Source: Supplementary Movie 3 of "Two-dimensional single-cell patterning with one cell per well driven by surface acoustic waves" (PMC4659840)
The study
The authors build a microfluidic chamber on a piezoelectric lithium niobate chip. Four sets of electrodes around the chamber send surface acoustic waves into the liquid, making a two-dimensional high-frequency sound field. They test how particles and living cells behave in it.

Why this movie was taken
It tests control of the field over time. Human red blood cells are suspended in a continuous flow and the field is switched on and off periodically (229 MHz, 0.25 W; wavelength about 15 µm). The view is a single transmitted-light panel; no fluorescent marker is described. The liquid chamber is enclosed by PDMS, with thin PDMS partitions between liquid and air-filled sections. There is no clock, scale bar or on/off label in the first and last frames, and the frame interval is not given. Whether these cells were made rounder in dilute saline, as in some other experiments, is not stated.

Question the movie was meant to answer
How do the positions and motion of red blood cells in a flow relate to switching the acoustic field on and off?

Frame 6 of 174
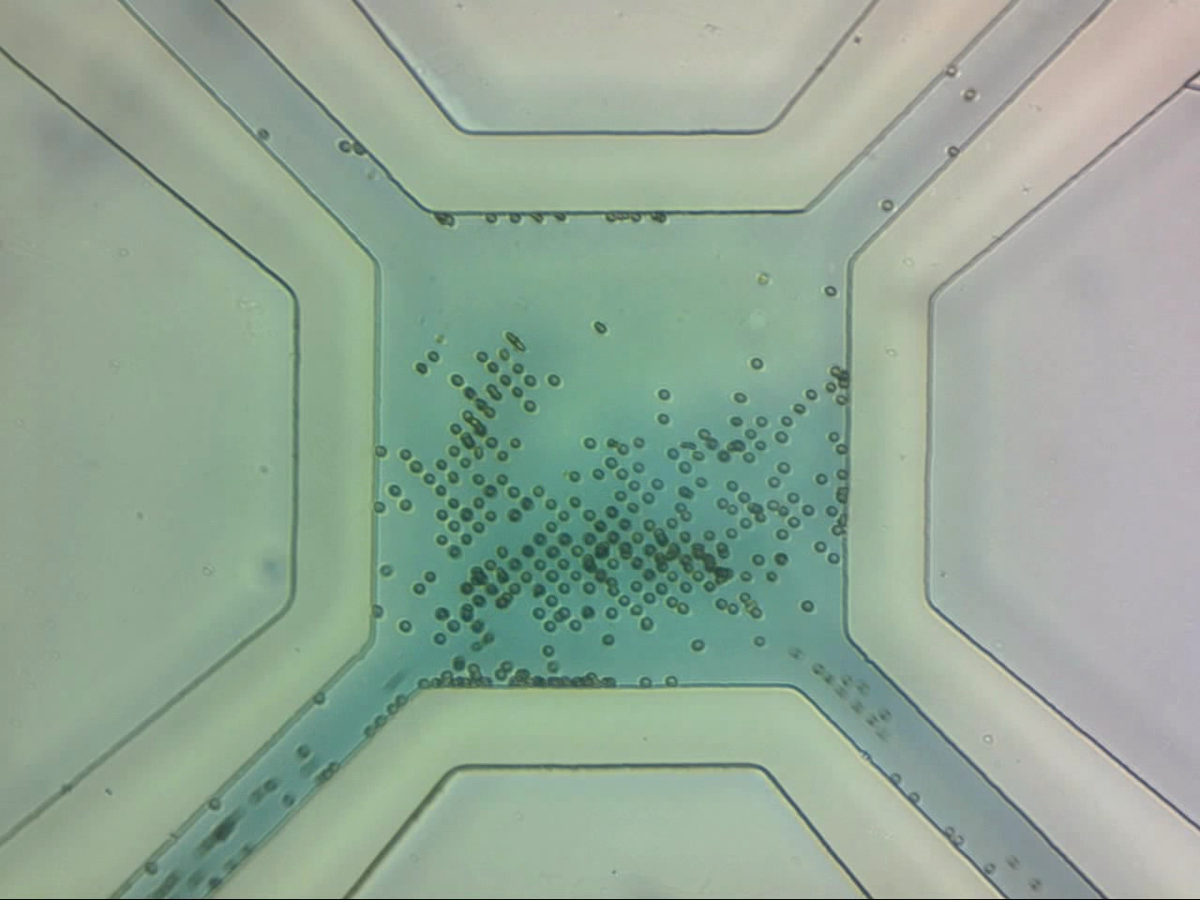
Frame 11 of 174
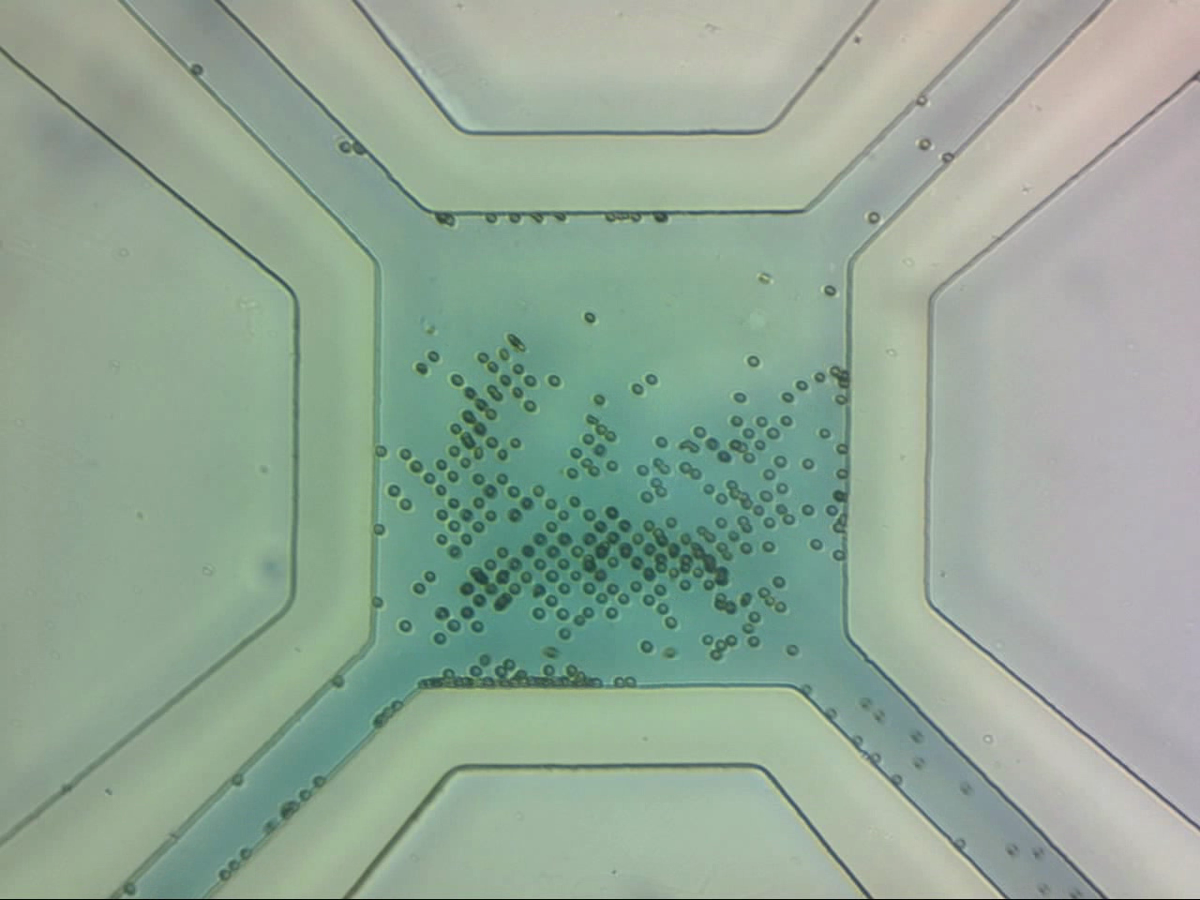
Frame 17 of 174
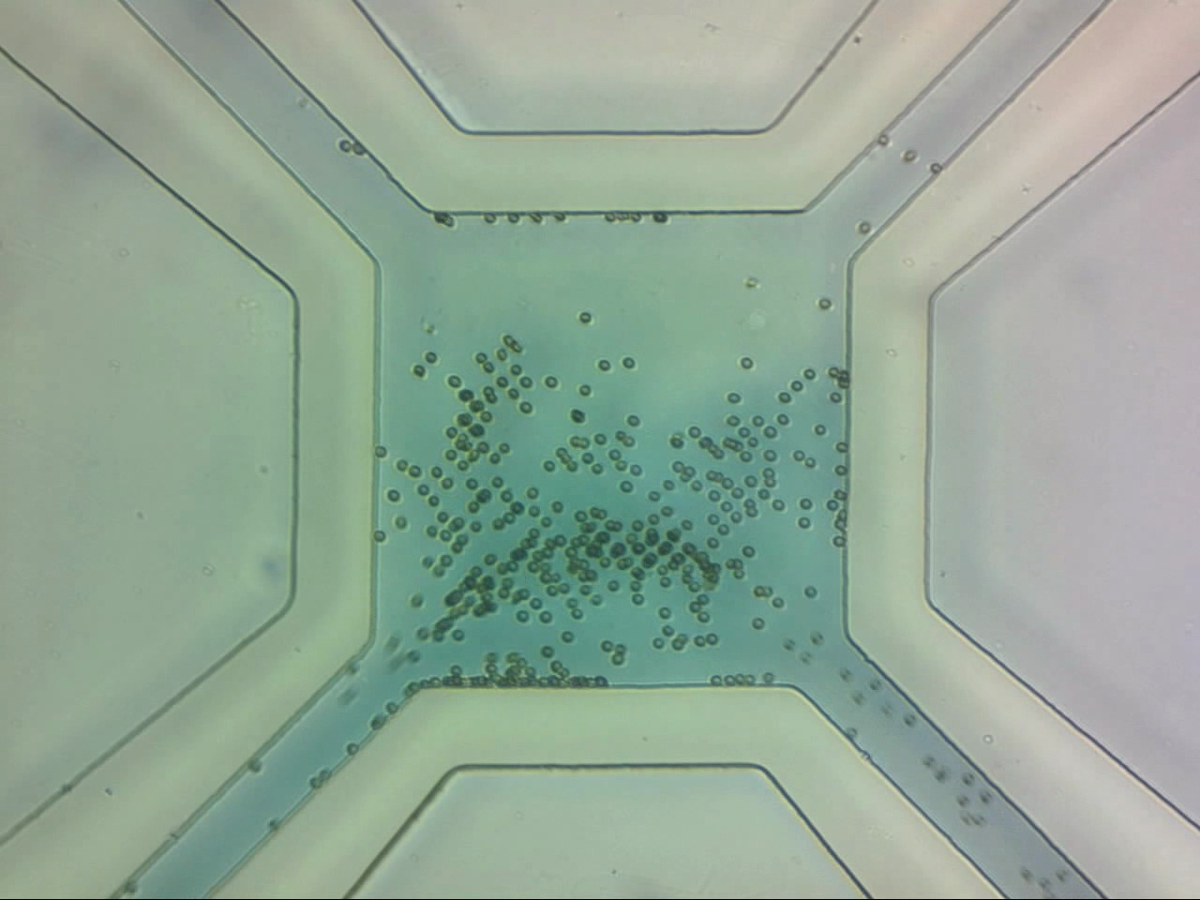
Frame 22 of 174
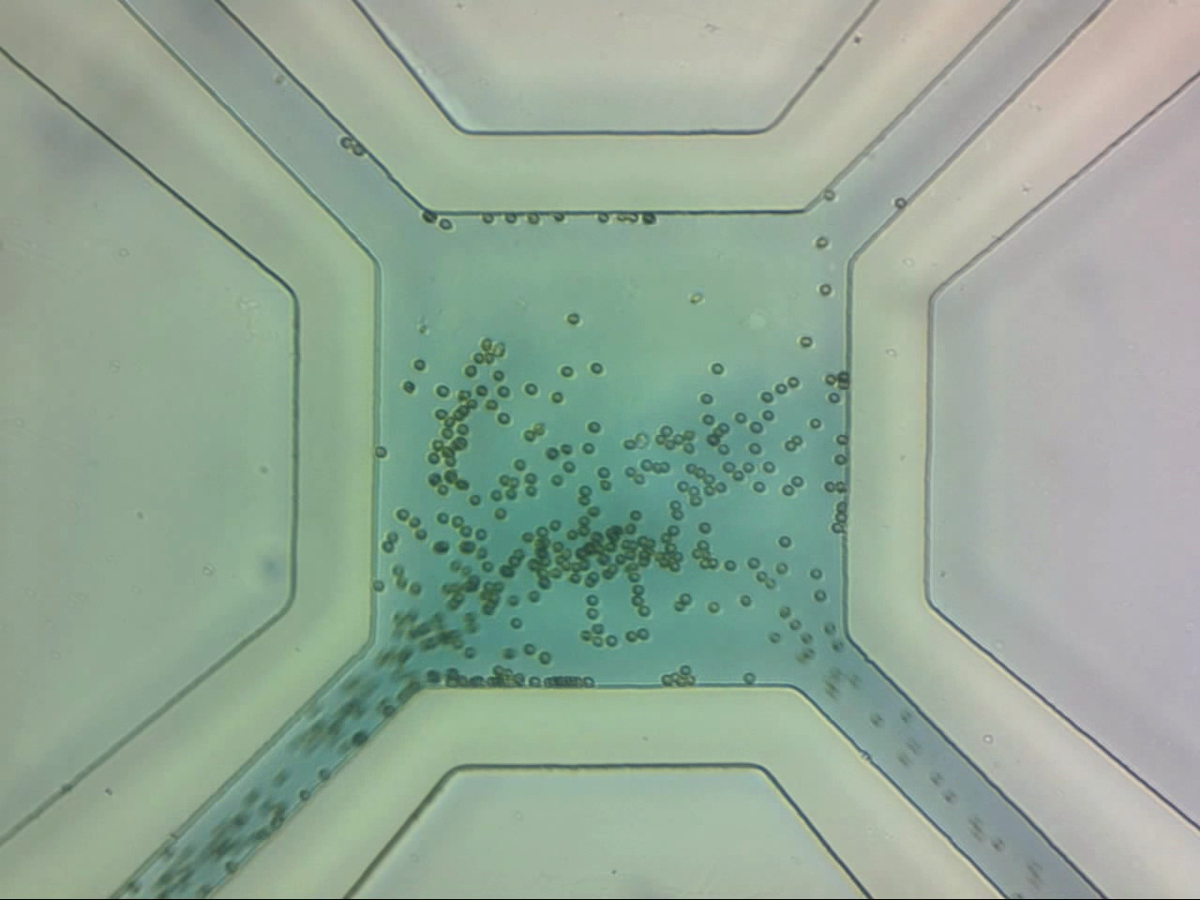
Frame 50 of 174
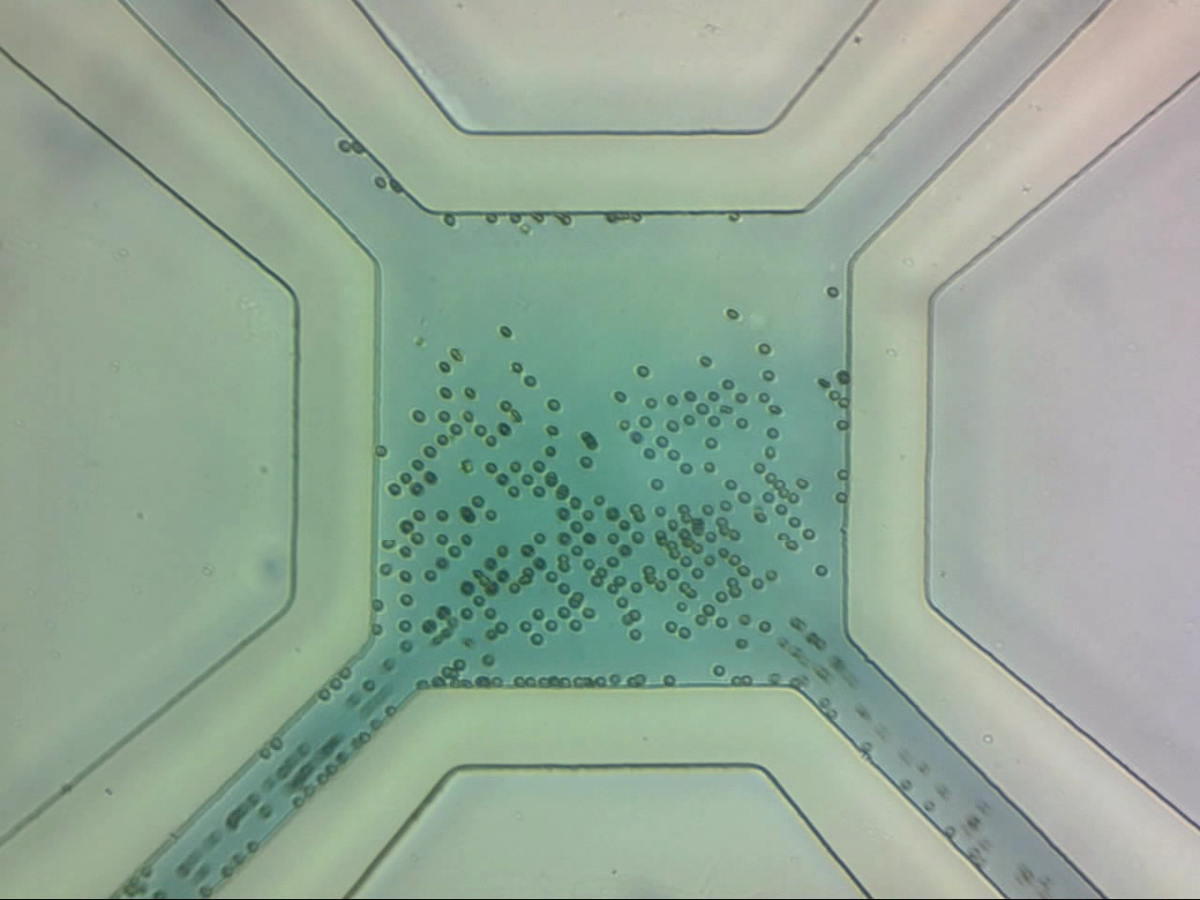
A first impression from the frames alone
Held cells creep up and left along the diagonal rows, oblique to their drift when the field is off. Seen: in each hold some centre and right cells advance along one diagonal family of rows, while left-half cells mostly keep their sites. With the field off, the same region drifts left with little rise. At least one lone cell (about 74-84) rises along the row faster than it drifts when free. Steered drag could turn a path but would not easily speed the cell up. Inference: the standing field is leaky along one diagonal, and streaming or an unbalanced travelling wave may add a push. Repeated cycling could then act as a ratchet moving cells across streamlines, a sorting effect beyond simple hold and release.

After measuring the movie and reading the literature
Held blood cells still slip along diagonal rows
With the sound field on most red blood cells stay put, but in the centre and right of the chamber 162 of 961 tracked cell paths slid up and left along one 45-degree row of the acoustic grid and 29 slid down and left along the other, mostly slower than the same cells drift once released; why one row is chosen is not known.

What could not be tested comes first: there is no stopped or reversed flow, no change of transducer power and no tracer, so the cause of the motion stays open.

With the field on, red cells sit in a square grid whose nearest neighbours lie on the image diagonals. Most stay. In the centre and right, 221 of 961 tracks moved more than 8 px within a hold, against 6 of 480 on the left, in all eight holds, over a background fixed to 0.25 px. Of the centre and right tracks, 162 slid up-left and 29 down-left. Among 124 long slides, 107 lay within 10 degrees of 45, and their angle did not follow the free flow. The grid guides the path.

Two parts of the first reading fail. Free flow is an arch that already rises on the far right and is level only in the centre. And held cells are not generally sped up: 15 of 95 beat their own along-row drift after release, 6 of 95 their total speed. The lone cell near frames 76-80 rose faster but was not faster overall.

I first took this for simple directional locking, known for tilted acoustic waves (PMC10845702) and optical lattices (PMC7588430). My tests say that is incomplete. Where free flow is level, drag favours neither diagonal, yet above y=500 60 of 189 tracks went up-left and none down-left; below y=600, 2 of 67 went up-left and 15 down-left. Slip does not grow with drag (rho -0.19), and the left half holds against stronger flow. Something else selects the row, and it changes across the chamber, so neither one uniform push nor one weak diagonal everywhere will do.

Candidates are local inequality of the field, a local acoustic push or streaming, flow diverted round the packed cells, and crowding. Diversion fits the split above and below the dense band, but slip does not follow the number of held cells (rho -0.02). Crowding helps: 57 of 165 crowded and 3 of 24 isolated tracks slipped. Three near-wall cells in three holds were faster than after release, but were picked from 14 tracks, none unusually fast in total speed.

The paper presents this movie only as hold and release (Fig. 10a,b); it mentions bias, local inequality and reconfiguring grids elsewhere, but not this slip. Ratcheting and sorting were not tested. This is a real leak of a known kind, with an unexplained choice of row, in one device.

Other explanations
1) Extra acoustic push (unbalanced travelling wave or streaming) choosing the row. For: equal-drag test (60:0 above, 2:15 below), greater rise in 61 of 95 cells, 3 near-wall cells faster than free. Against: one uniform push cannot give the reversal below; 80 of 95 are no faster along the row; left half has mean slip about 0. Some contribution: about 40%.
2) Local field inequality (weaker on the right, or one wave stronger locally). For: left-right difference; paper says the field can be stronger in one direction locally (Fig. 8 text). Against: not measured here. About 45%.
3) Flow rerouted round the dense held cells (densest at y 500-600). For: row choice diverges upward above and downward below that band. Against: up-left fraction per hold does not follow the number of held cells (169 down to 82; rho -0.02, 8 holds); upper-left corridor outflow about unchanged (few cells). About 25%.
4) Crowding or bumping by newcomers. For: isolated tracks slipped less (3 of 24) than crowded ones (57 of 165); right side receives fresh cells. Against: some lone cells cross empty areas. Contributor, about 40%; does not by itself choose the row.
5) Field lifts cells to faster liquid: could explain the few speed-ups, not the row. Contributor about 30%; unmeasured.
6) Tracking or stage artefact: about 2%; neighbours stay still and background is fixed.
These are not exclusive.

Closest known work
Nearest, PMC10845702 (opened): tilted-angle standing SAW; at high pressure the simulated particle path coincides with the nodal line rather than the flow. Same: acoustic rows set the direction of flow-driven particles. Differs: 1D lines, designed tilt, submicron particles.
PMC7588430 (opened): simulated optical trap lattice with flow; locked travel angles, used for sorting; lists directional locking in many systems. Differs: optical, simulated.
PMC4659840 (source, opened): deliberate bias bumping beads across the same kind of grid; no flow-driven slip of red cells.
PMC10575966 (abstract only): solitons in overfilled optical wells.
Left as new: measured flow-driven slip in a 2D one-cell-per-well acoustic grid, and a row choice that differs and reverses across the chamber at equal drag. Only 7 searches, open papers only.

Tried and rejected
Pure drag with symmetric locking: rejected. General speed-up: rejected (15 of 95 along the row); 16 of 101 sliders beat the local median free along-row speed and 5 of 101 its 90th percentile, fewer than expected for freely drifting cells. Uniform up-left push: not seen on the left and reversed below. Flow rerouting scaled by held cells: no trend. Stage drift: no. Corridors: few cells; upper-right corridor cells froze in frames 76-80 but moved in another hold, inconclusive. Bottom-right inlet: too fast to match. Movie 2 tracking: uninformative. Limits: one movie, one device, unknown frame interval, modelled free flow, linking in crowded areas can swap neighbours.

